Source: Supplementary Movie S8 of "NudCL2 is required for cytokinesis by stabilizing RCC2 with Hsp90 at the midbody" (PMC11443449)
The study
The authors examine the protein NudCL2, a co-chaperone of Hsp90, in dividing human cells, using knockout lines, rapid protein degradation and live imaging.

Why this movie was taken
It belongs to a pair (S7 and S8) testing acute removal of NudCL2 late in division. NudCL2 knockout HEK-293 cells stably express OsTIR1 and NudCL2 fused to a mini-auxin-inducible degron (mAID), so that adding auxin triggers degradation of the fusion protein. Cells were synchronised by thymidine-nocodazole block, released for 30 min to reach anaphase, then given auxin and the DNA dye Hoechst 33342. From the file order this is probably the auxin-treated cell and S7 the untreated (mock) one; no label in the frames confirms this. Single panel: grey is differential interference contrast (DIC), blue is DNA (Hoechst). 40x objective, one frame every 5 min. The printed clock is hours:min after auxin and Hoechst addition, from 00:15 to 02:45. No scale bar is visible in the frames seen.

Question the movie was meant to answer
How does a cell already in division proceed, in shape and in DNA, when NudCL2 is acutely depleted?

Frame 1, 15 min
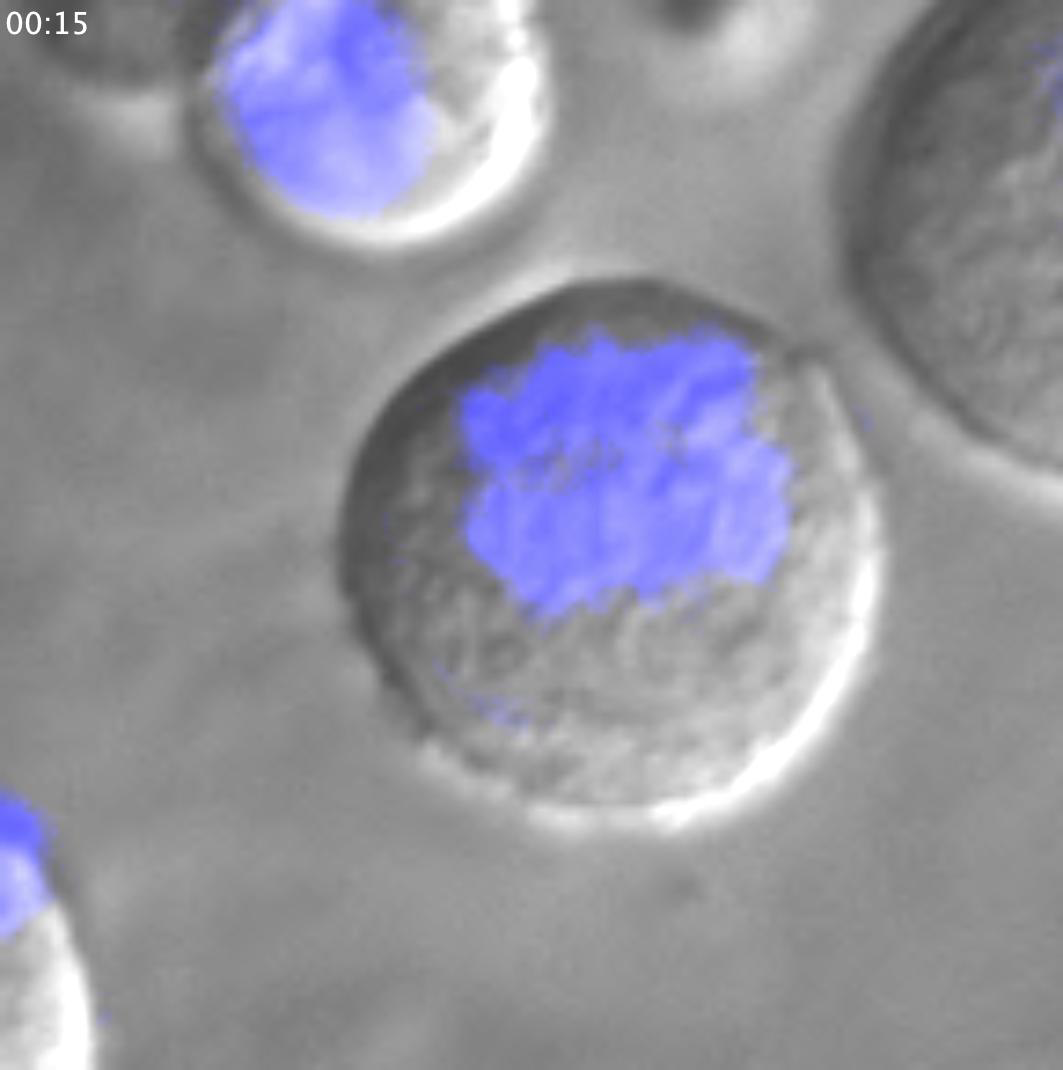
The central cell is a human HEK-293 cell in mitosis, rounded up by its tense actomyosin cortex, with its chromosomes condensed and no nuclear outline around the DNA. Normally, once every chromosome is attached to the spindle, the APC/C triggers cohesin cleavage and the sister chromatids move to opposite poles. The central spindle and RhoA then direct an actomyosin ring to furrow the cell between them, and the midbody bridge is finally cut by abscission. NudCL2 helps Hsp90 stabilise client proteins, so losing it could weaken one of these steps through loss of a client. Here its mAID fusion should be recruited by auxin-bound OsTIR1 to a ubiquitin ligase and degraded, which tests what the cell still needs once division has begun.

At 15 min the Hoechst-stained chromatin is a broad, ragged mass lying off-centre, crossed by an incomplete, DNA-poor cleft. This fits sister sets just starting to part in early anaphase, though a tilted or poorly aligned plate could look similar. The cortex is still almost circular with no furrow, so cytokinesis has not visibly begun. Auxin-driven degradation commonly takes tens of minutes, so some NudCL2 probably remains; nothing in these channels reports its level.

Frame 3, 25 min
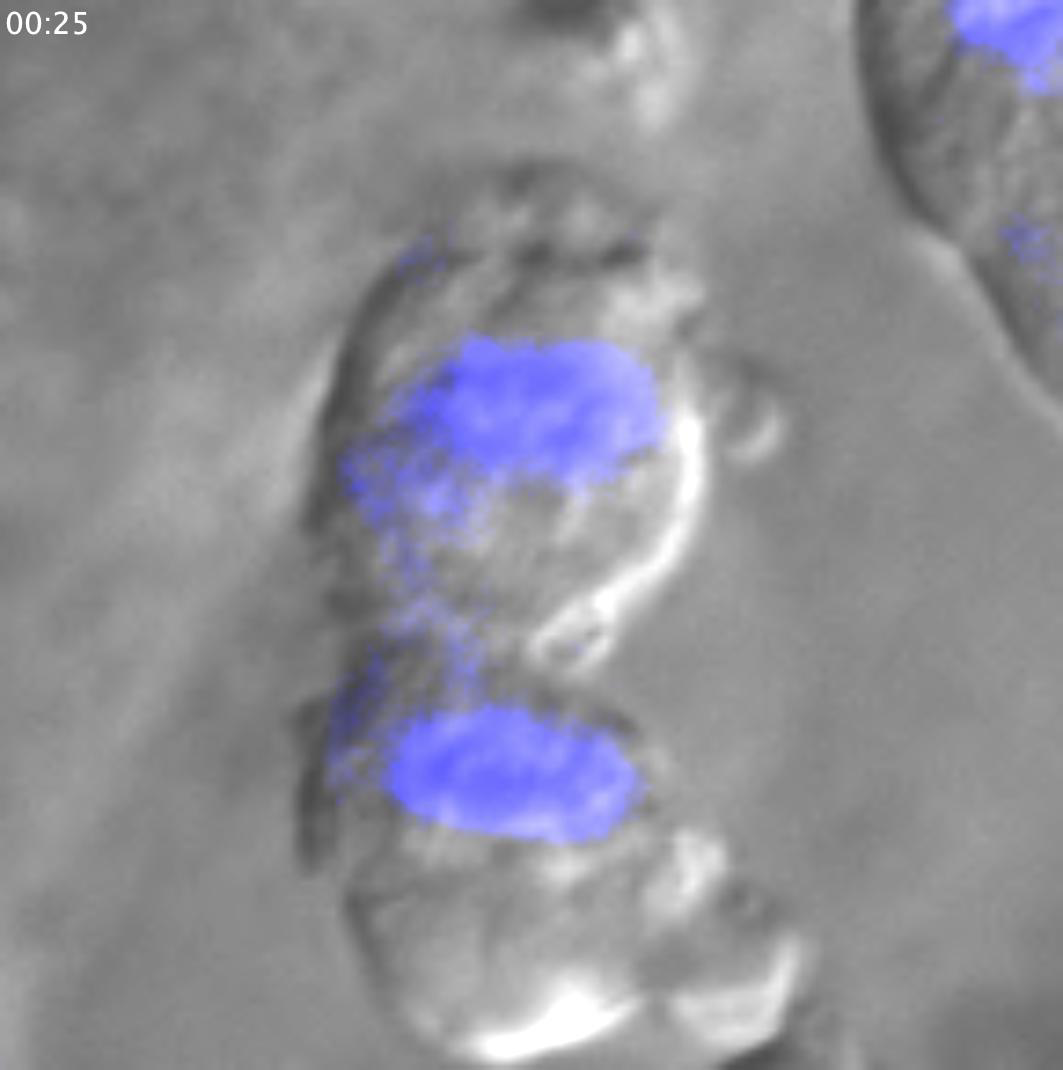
The cell has gone from sister separation to deep furrowing in ten minutes, so the 15 min chromatin was indeed early anaphase. By 20 min the spindle had pulled the sisters into two compact, roughly parallel plates and the cell had elongated along that axis. By 25 min the chromatin sets are further apart, probably helped by anaphase B spindle elongation, and the cortex has pinched between them. The furrow is much deeper on one side, as often happens when ring contraction is uneven or adhesion holds the other side.

Blebs now bulge at both ends and from one flank. In other dividing cells, polar blebs vent pressure as the ring squeezes cytoplasm, so these probably reflect normal contractility.

Faint Hoechst signal trails between the sets through the unconstricted side. It could be a chromatin bridge or lagging DNA, but similar weak signal lined the cortex at 20 min, so background or out-of-focus dye is equally possible. Any NudCL2 loss so far has not blocked segregation or furrowing.

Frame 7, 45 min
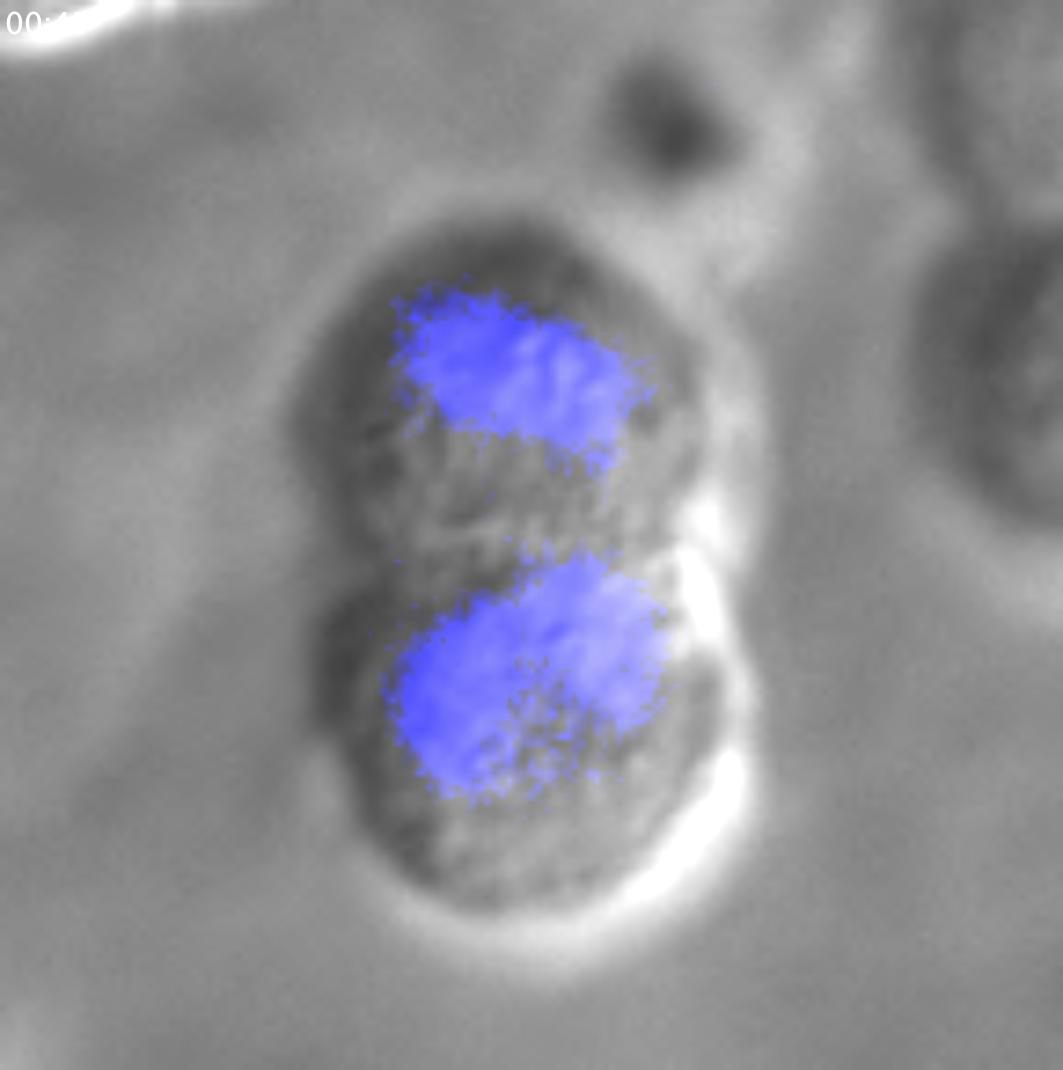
The two daughters seem to stall partway through cytokinesis, and the furrow is probably starting to relax. By 30 min the polar blebs had gone, the daughters had rounded up and the cortex was indented on both sides, yet the neck stayed broad: at 35 min it was still about half a daughter's diameter, with no midbody bridge. By 45 min it spans more than four fifths of that diameter and the boundary between the daughters blurs. Softer focus exaggerates the blur, but the notches themselves are shallower. In the companion movie (S7, probably the mock cell) the daughters' edges already abut right across the division plane by 30 min and stay distinct to 45 min.

The chromatin sets also move about 15% closer from 35 to 45 min. S7 shows a similar approach, so this is probably ordinary post-anaphase recoil and no evidence of regression.

Trailing DNA now looks more likely than it did at 25 min: a Hoechst-positive patch sat between one set and the furrow at 30 min, and signal spanned the neck at 35 min. Such DNA can destabilise a furrow in other cells, but it fades by 45 min, so it may have been drawn into a daughter or left focus. The daughter set nearer the furrow turns and broadens, probably as it decondenses toward a nucleus.

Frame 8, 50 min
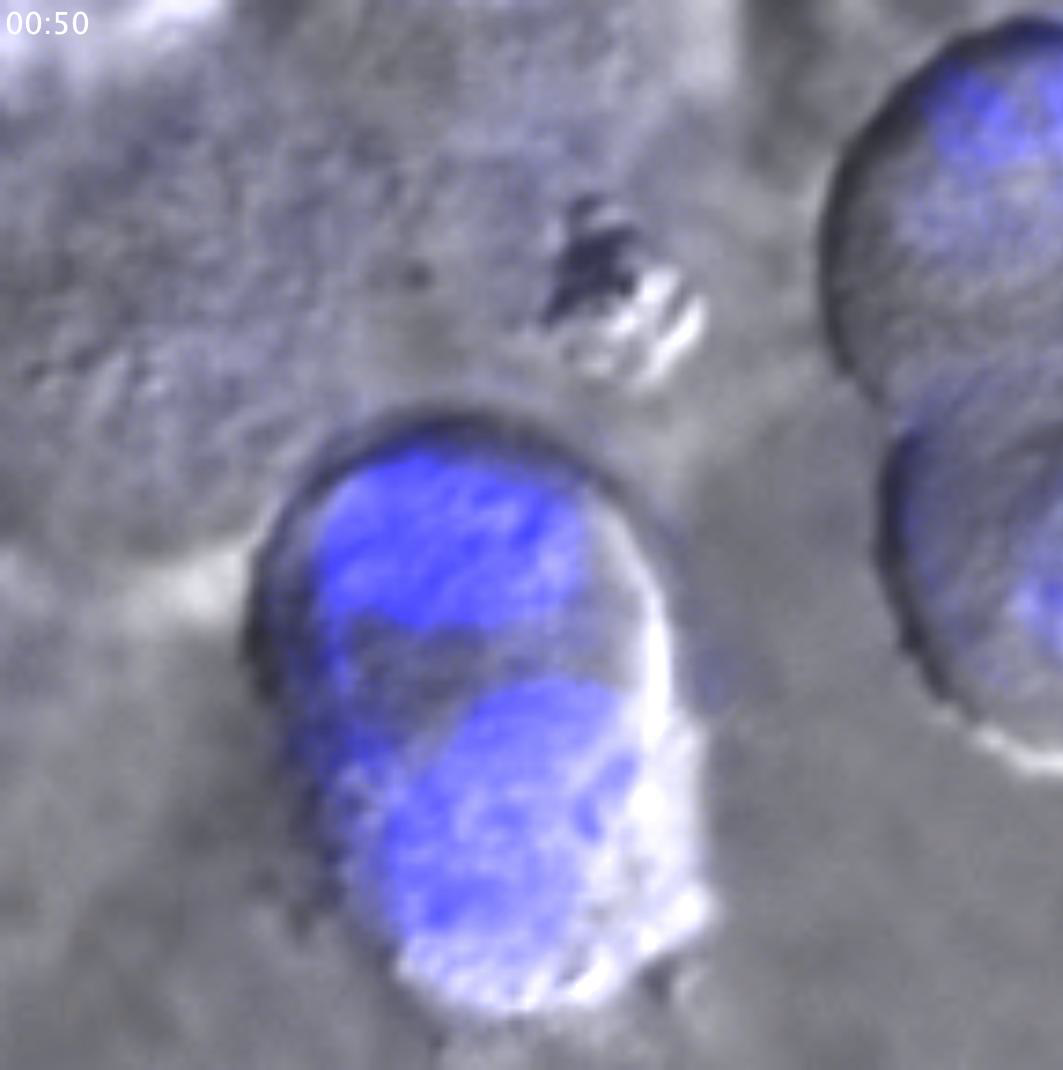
Cytokinesis now appears to be failing: the notches still present at 45 min have opened into a nearly smooth oval, apart from a small step on one flank, and the cell has shortened by roughly a sixth along its division axis. Since the neck was still broad at 35 min and no midbody bridge was seen, the contractile ring or its anchorage to the central spindle may have given way. Shared cytoplasm is an inference from the outline. The focal plane jumps toward the substrate in this same five minutes, so part of the abrupt change is optical, and daughters overlapping in a tilted view remain possible. Against that, the neighbouring pair keeps a clear notch, and in the companion movie S7 the daughters keep a distinct edge between them at this time.

Both chromatin sets stay separate and look broader, consistent with decondensation into two nuclei. The dim background becomes visible all at once while the chromatin is hardly brighter, which points to focus or display level rather than extra dye binding and may exaggerate their spread. Weak Hoechst signal runs along one side between them, so trailing DNA is still possible, as is cortical or diffuse dye. Ragged protrusions at one end suggest blebbing or early respreading.

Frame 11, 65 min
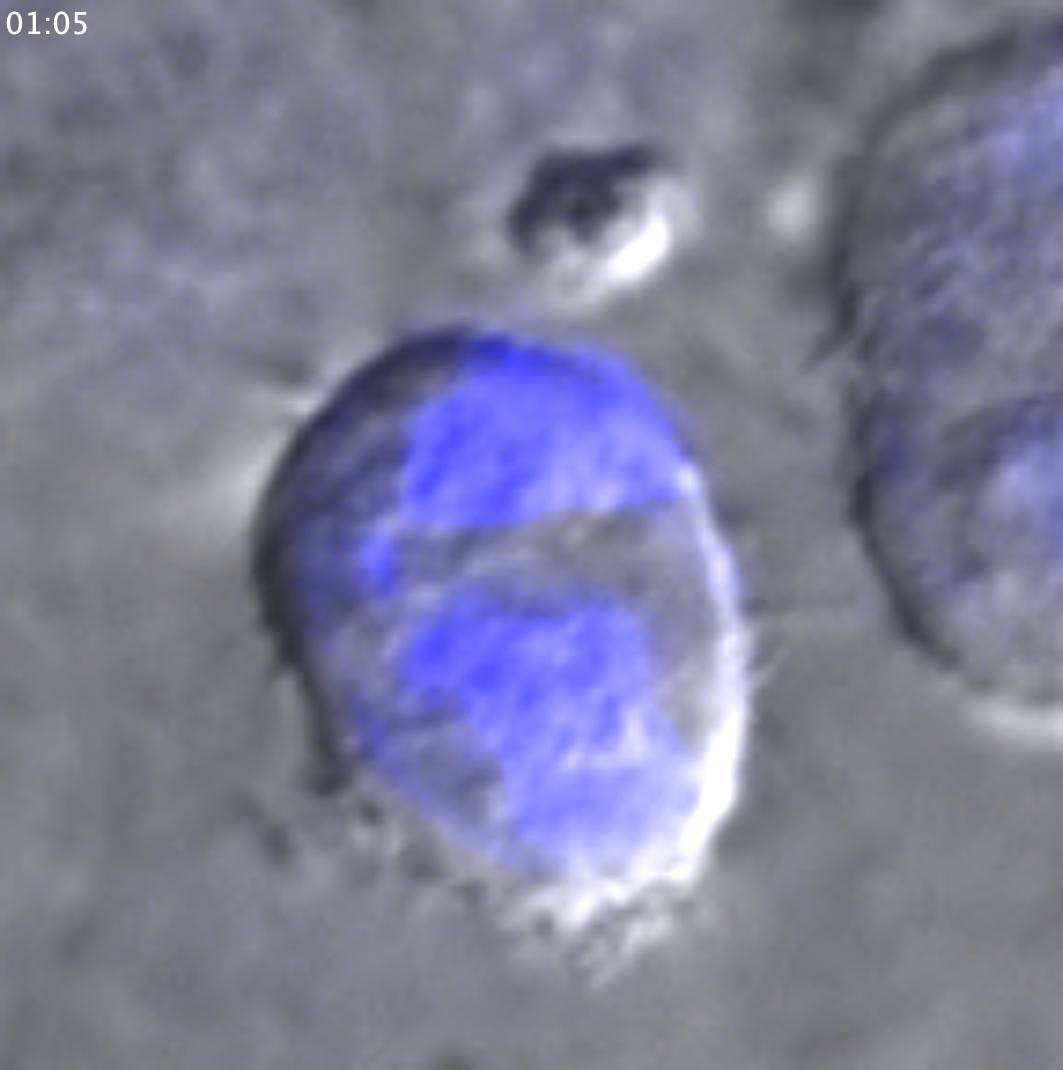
The merger of the two halves has held for 15 min, which strengthens the case for furrow regression over daughters briefly overlapping. The cell stays a single, nearly smooth oval, and the step left on its flank at 50 min is gone. DIC shows no clear membrane between the chromatin sets, although a thin or tilted one could be missed. Fine protrusions now fringe one end and appear along a flank, so the cell is probably leaving mitotic rounding and starting to respread.

The two broad chromatin sets remain separate, consistent with two reforming nuclei. They nearly touch at 60 min and part again by 65 min, probably through rotation or drift in the shared cytoplasm. A tail of Hoechst signal beside one set becomes a small, distinct patch, possibly lagging DNA forming a micronucleus.

The neighbouring pair, which I used as a contrast at 50 min, also loses its notch by 65 min. It may be failing too, or its daughters may be spreading against each other, so it is no longer a reliable control.

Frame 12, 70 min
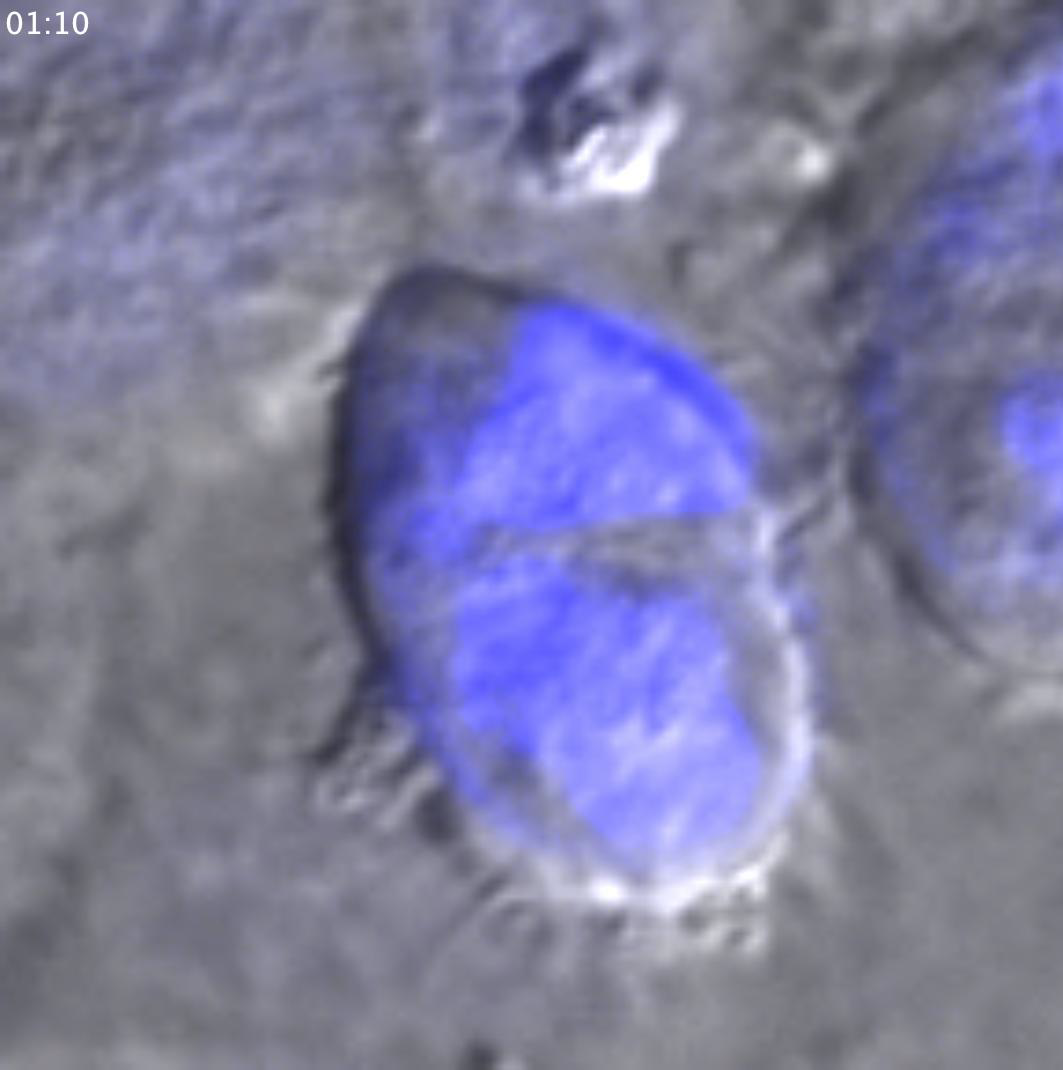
The cell is probably in early G1-like exit from mitosis, rebuilding two nuclei inside what still looks like one undivided body. Both chromatin sets fill more of the cell with smoother outlines, as expected when chromosomes decondense and nuclear envelopes import protein and swell, though no envelope marker is present. Their Hoechst area rises by about 40% in five minutes with no gain in peak brightness. That is fast for nuclear swelling, so out-of-focus light probably adds to it. The nuclei press close together, leaving only a wedge of cytoplasm that narrows toward one flank.

The small patch I suggested might be a micronucleus is no longer distinct: it blends into diffuse signal beside both sets, so it may have joined a nucleus, left focus or never been separate DNA.

The cortex is less round, with a blunt corner at one end and more fine protrusions around the other, supporting gradual respreading. A slight dent has appeared on one flank level with the gap. It could be a furrow remnant or a hidden boundary between daughters, so the binucleate reading is still likely but not proven.

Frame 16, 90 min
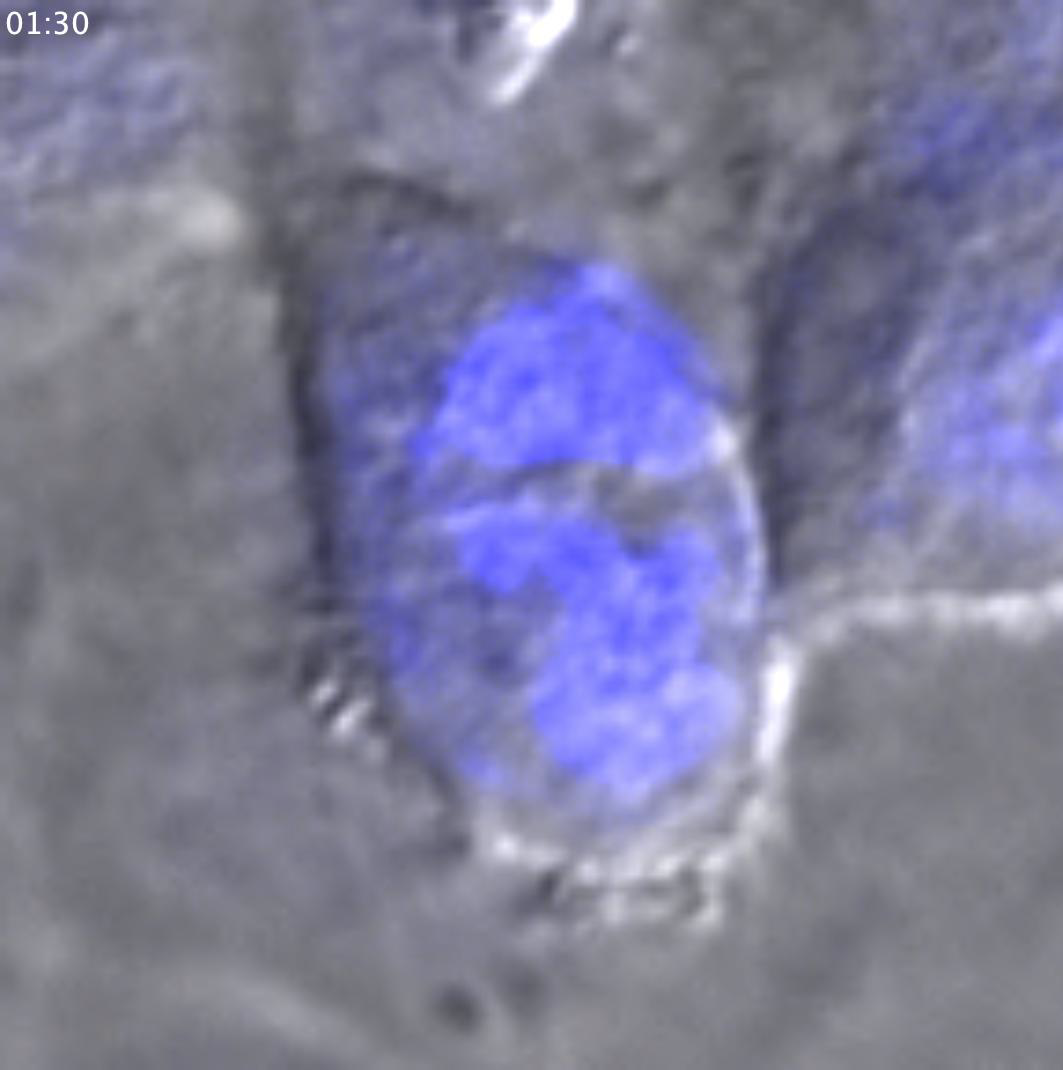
The cell goes further into interphase-like reorganisation without dividing: it respreads while its two nuclei take shape in what still looks like one cytoplasm. The dent seen at 70 min is gone by 75 min and does not return, so it was not a stable furrow. By 90 min the blunt corner has flattened into a broad, low margin, probably as new adhesions let the cortex relax. The spreading neighbour meets its flank from about 80 min, so crowding may also shape it.

The nuclei differ. One stays a compact wedge, while the other turns lobed and indented, with a round body beside it at 80 min that looks like a joined lobe at 85 and 90 min. Lagging chromosomes enclosed late could give such lobes or a micronucleus, but rotation or uneven envelope reassembly could too.

A sharp DIC edge now curves between the nuclei. It could be a nuclear margin or a daughter membrane, but granular cytoplasm appears to continue past it along one flank, favouring a binucleate cell.

